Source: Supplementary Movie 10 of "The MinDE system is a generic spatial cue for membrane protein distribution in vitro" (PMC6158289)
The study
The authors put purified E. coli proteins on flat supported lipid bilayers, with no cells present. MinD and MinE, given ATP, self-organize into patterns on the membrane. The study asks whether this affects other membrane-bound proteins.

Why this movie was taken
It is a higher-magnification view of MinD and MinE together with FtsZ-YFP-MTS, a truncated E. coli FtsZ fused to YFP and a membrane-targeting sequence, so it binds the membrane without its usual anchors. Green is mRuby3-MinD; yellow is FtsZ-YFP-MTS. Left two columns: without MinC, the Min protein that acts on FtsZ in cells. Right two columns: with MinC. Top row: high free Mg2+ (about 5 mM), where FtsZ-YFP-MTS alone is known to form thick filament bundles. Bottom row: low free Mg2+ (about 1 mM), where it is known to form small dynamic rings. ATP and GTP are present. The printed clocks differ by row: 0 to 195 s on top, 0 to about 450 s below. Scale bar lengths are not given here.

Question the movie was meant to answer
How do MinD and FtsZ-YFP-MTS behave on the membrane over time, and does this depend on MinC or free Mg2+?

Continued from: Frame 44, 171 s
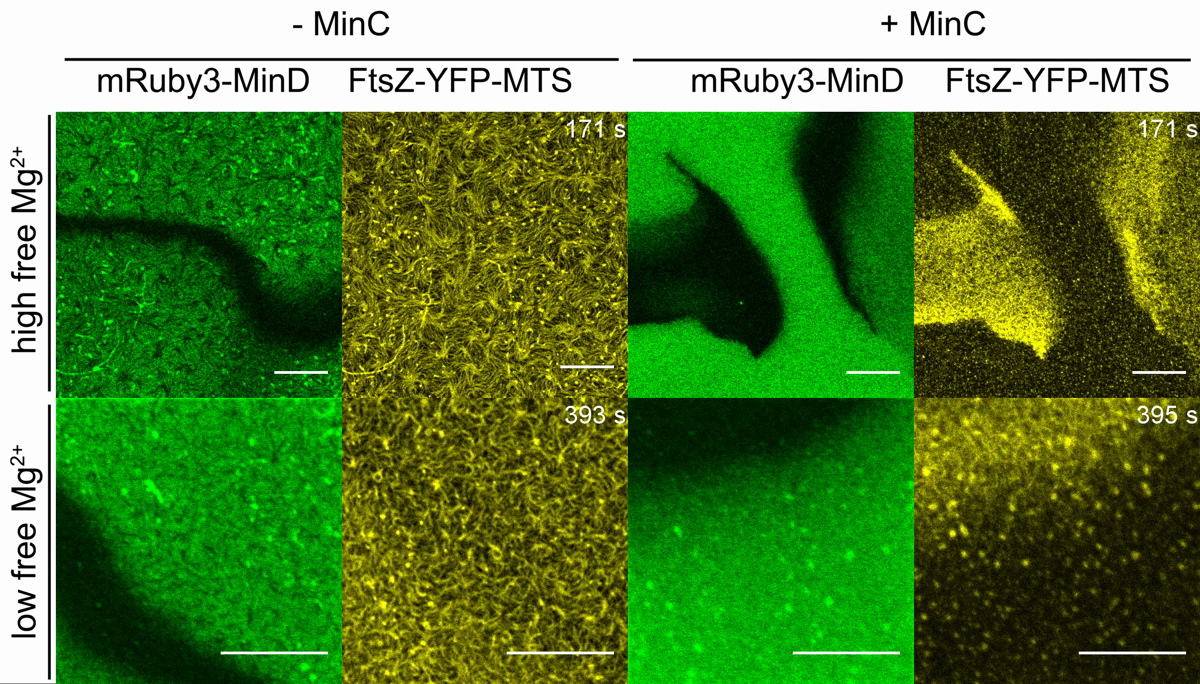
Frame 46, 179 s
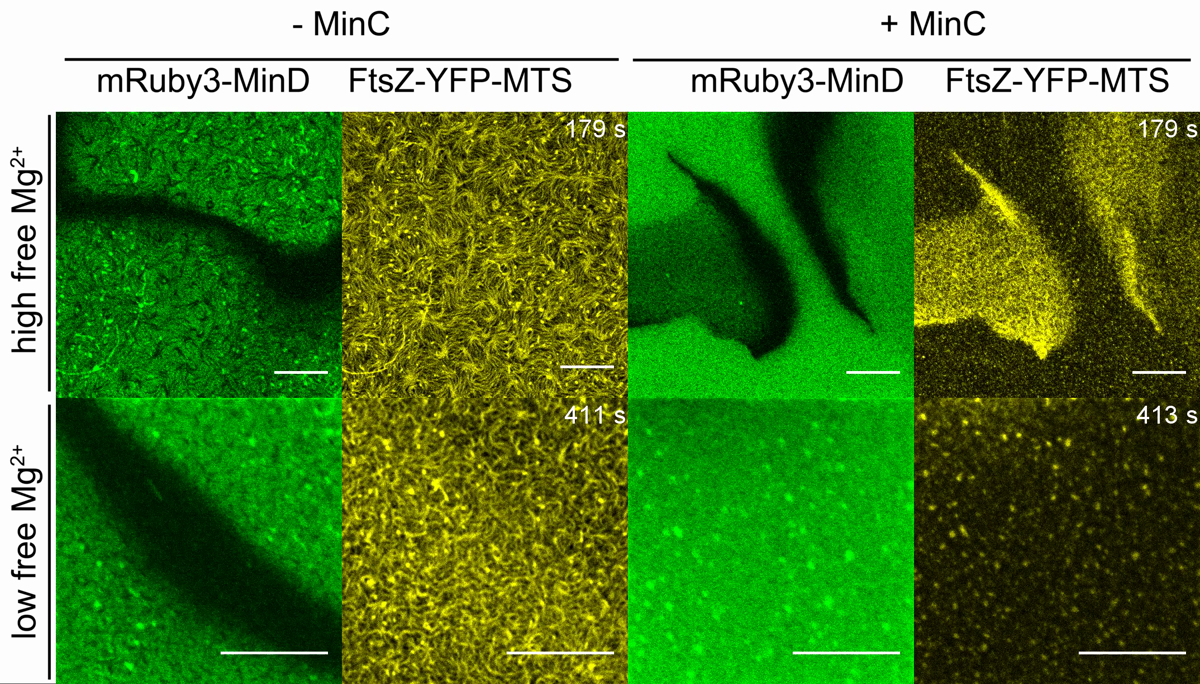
With MinC, returning MinD strips the low-Mg2+ field of FtsZ mesh for a third time, after the clearances near 36 and 300 s. MinD closes its remaining trough between 395 and 413 s; the diffuse mesh shrinks to a remnant by 404 s and is nearly gone by 413 s, leaving spots. Repeated clearance argues for cyclic MinC-driven disassembly rather than gradual FtsZ loss. At high Mg2+, MinD thickens inside the merged gap, confining its trough to the curved outer border. FtsZ starts thinning in the interior but still overlaps intermediate MinD and stays dense toward that border, the same clearance lag. In the lateral trough, MinD refills the outer side and FtsZ narrows to a border band below.

Without MinC, the low-Mg2+ trough advances while MinD refills behind it. A bright MinD streak almost vanishes as the trough passes, so MinD turns over there too. FtsZ is denser in and behind the trough than ahead, by about 15 to 20%, renewing support for weak modulation. At high Mg2+, the trough shifts over bundles that keep their layout.

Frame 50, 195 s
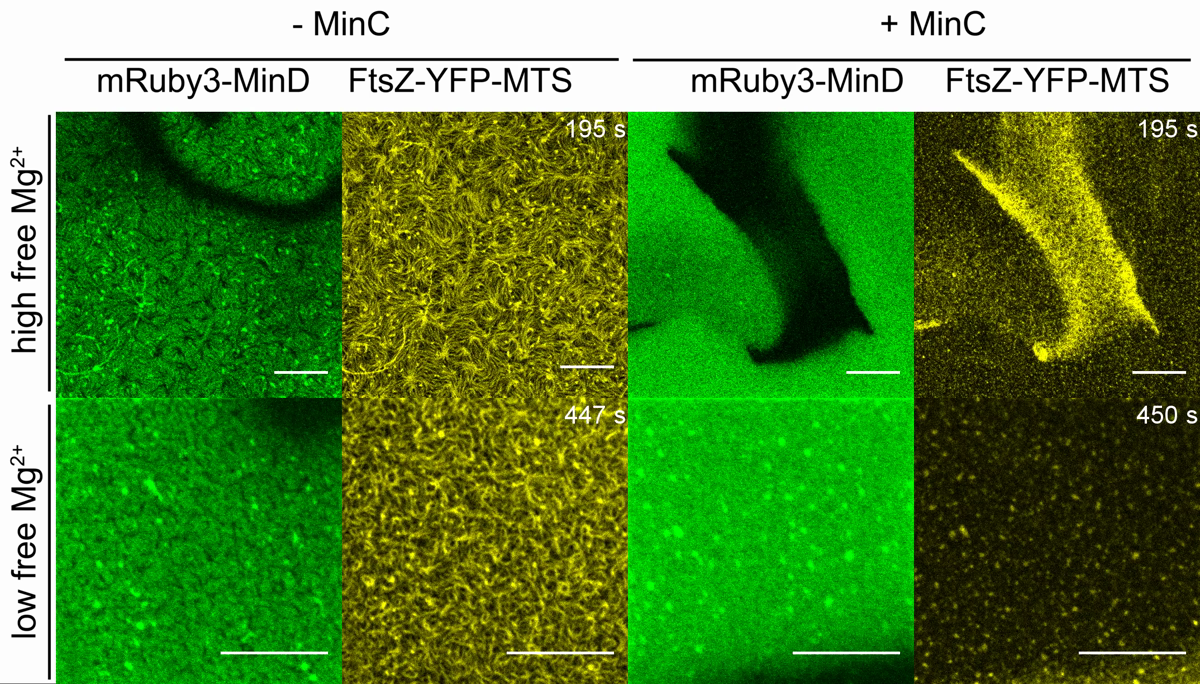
With MinC, MinD and FtsZ exchange territory again. At high Mg2+, MinD leaves the strip between the two troughs, merging them by 187 s. FtsZ, at first confined to the flanking bands, spreads inward and fills most of the new gap by 195 s, again trailing MinD loss by several seconds. Over the same 16 s, MinD thickens in the older gap and nearly all FtsZ there disappears, surviving beside a MinD-poor sliver. At low Mg2+, MinD holds the field until an edge opens by 450 s. A thin rim of diffuse FtsZ is already forming along that edge, while elsewhere only spots remain.

Without MinC, the low-Mg2+ trough leaves and the MinD streak brightens again, confirming turnover there. The FtsZ mesh stays denser only toward the corner the trough leaves by. At high Mg2+, the trough curves around a MinD island over bundles that keep their layout, though FtsZ is slightly denser on the side MinD has recently left. In this movie, therefore, clearance is seen only with MinC, at both Mg2+ levels. Without it, FtsZ density still follows the MinD trough, modestly in the low-Mg2+ mesh and by only a few percent in the high-Mg2+ bundles.

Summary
MinD binds the membrane with ATP, MinE releases it, and this cycle produces travelling waves in all four conditions. FtsZ-YFP-MTS binds the same membrane independently. With MinC, FtsZ becomes tightly tied to the wave. It assembles where MinD has left and disappears after MinD returns. At high Mg2+ assembly lags by about 5 s and loss by about 10 s; at low Mg2+ both lags are within about one 9 s frame. MinC may need to leave or accumulate first, or the lag may reflect FtsZ's own turnover, since subunits stay about 10 to 15 s in membrane filaments (PMC5979038). At low Mg2+, MinD stripped the FtsZ mesh by about 36, 303 and 413 s, leaving bright spots, and the mesh rebuilt in between. At high Mg2+, FtsZ filled newly merged MinD gaps at 79 to 87 s, 163 to 171 s and 187 to 195 s. Without MinC, FtsZ was never cleared, but its density followed the wave. The low-Mg2+ mesh became about 10 to 25% denser in and just behind each MinD trough. The high-Mg2+ bundles kept their layout to 195 s and gained only a few percent, peaking 12 to 16 s after MinD left.

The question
MinD travels in waves with or without MinC. FtsZ-YFP-MTS is cleared and rebuilt in opposition to MinD only with MinC, at both Mg2+ levels (high: 47, 103, 195 s; low: 110, 239, 349, 450 s). Without MinC, Mg2+ sets the architecture and the size of the response: static bundles that barely respond at high Mg2+, and a remodelling mesh that shifts modestly at low Mg2+ (best near 301 s; in the frames above, 109, 164, 237 and 393 s). MinD and MinE alone therefore also modulate FtsZ, probably by displacing it from the membrane, as other work shows for unrelated membrane proteins (PMC6803595). Energy transfer from YFP to mRuby3 could lower FtsZ signal under MinD, but FtsZ stays bright after MinD has largely returned, which argues against that as the sole cause. One field represents each condition, and MinC is not imaged.

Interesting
First, with MinC at high Mg2+, FtsZ returns as a fine, diffuse layer, not the bundles seen without MinC. In other work, bundles form only at high FtsZ density on the membrane (PMC5979038), so one MinD-free interval may be too short to reach it, or residual MinC may block lateral association. I am fairly sure of the difference, not its cause. Test: remove MinC or stall MinD mid-movie and watch for bundling.

Second, the MinD pattern repeats more slowly with MinC: about 118 s against 103 s at high Mg2+, and 119 s against 93 s at low Mg2+. The study's wider-field Movie 9 gives about 120 s against 100 s. MinC and MinE share a binding site on MinD (PMC6803595), so MinC may delay MinE-driven release, although losing the FtsZ cover could also matter. Confidence is moderate, because few cycles and fields are available. Test: kymographs over many waves, titrating MinC with and without FtsZ.

Third, low-Mg2+ FtsZ spots survive full MinD coverage at the same sites (303, 413, 450 s), and nearly half coincide with MinD spots. They could be MinC-resistant aggregates or membrane defects that also attract MinD. The persistence is clear, but their cause is not, and display changes prevent reading how much FtsZ they hold. Test: FRAP, a lipid dye, and FtsZ without GTP.

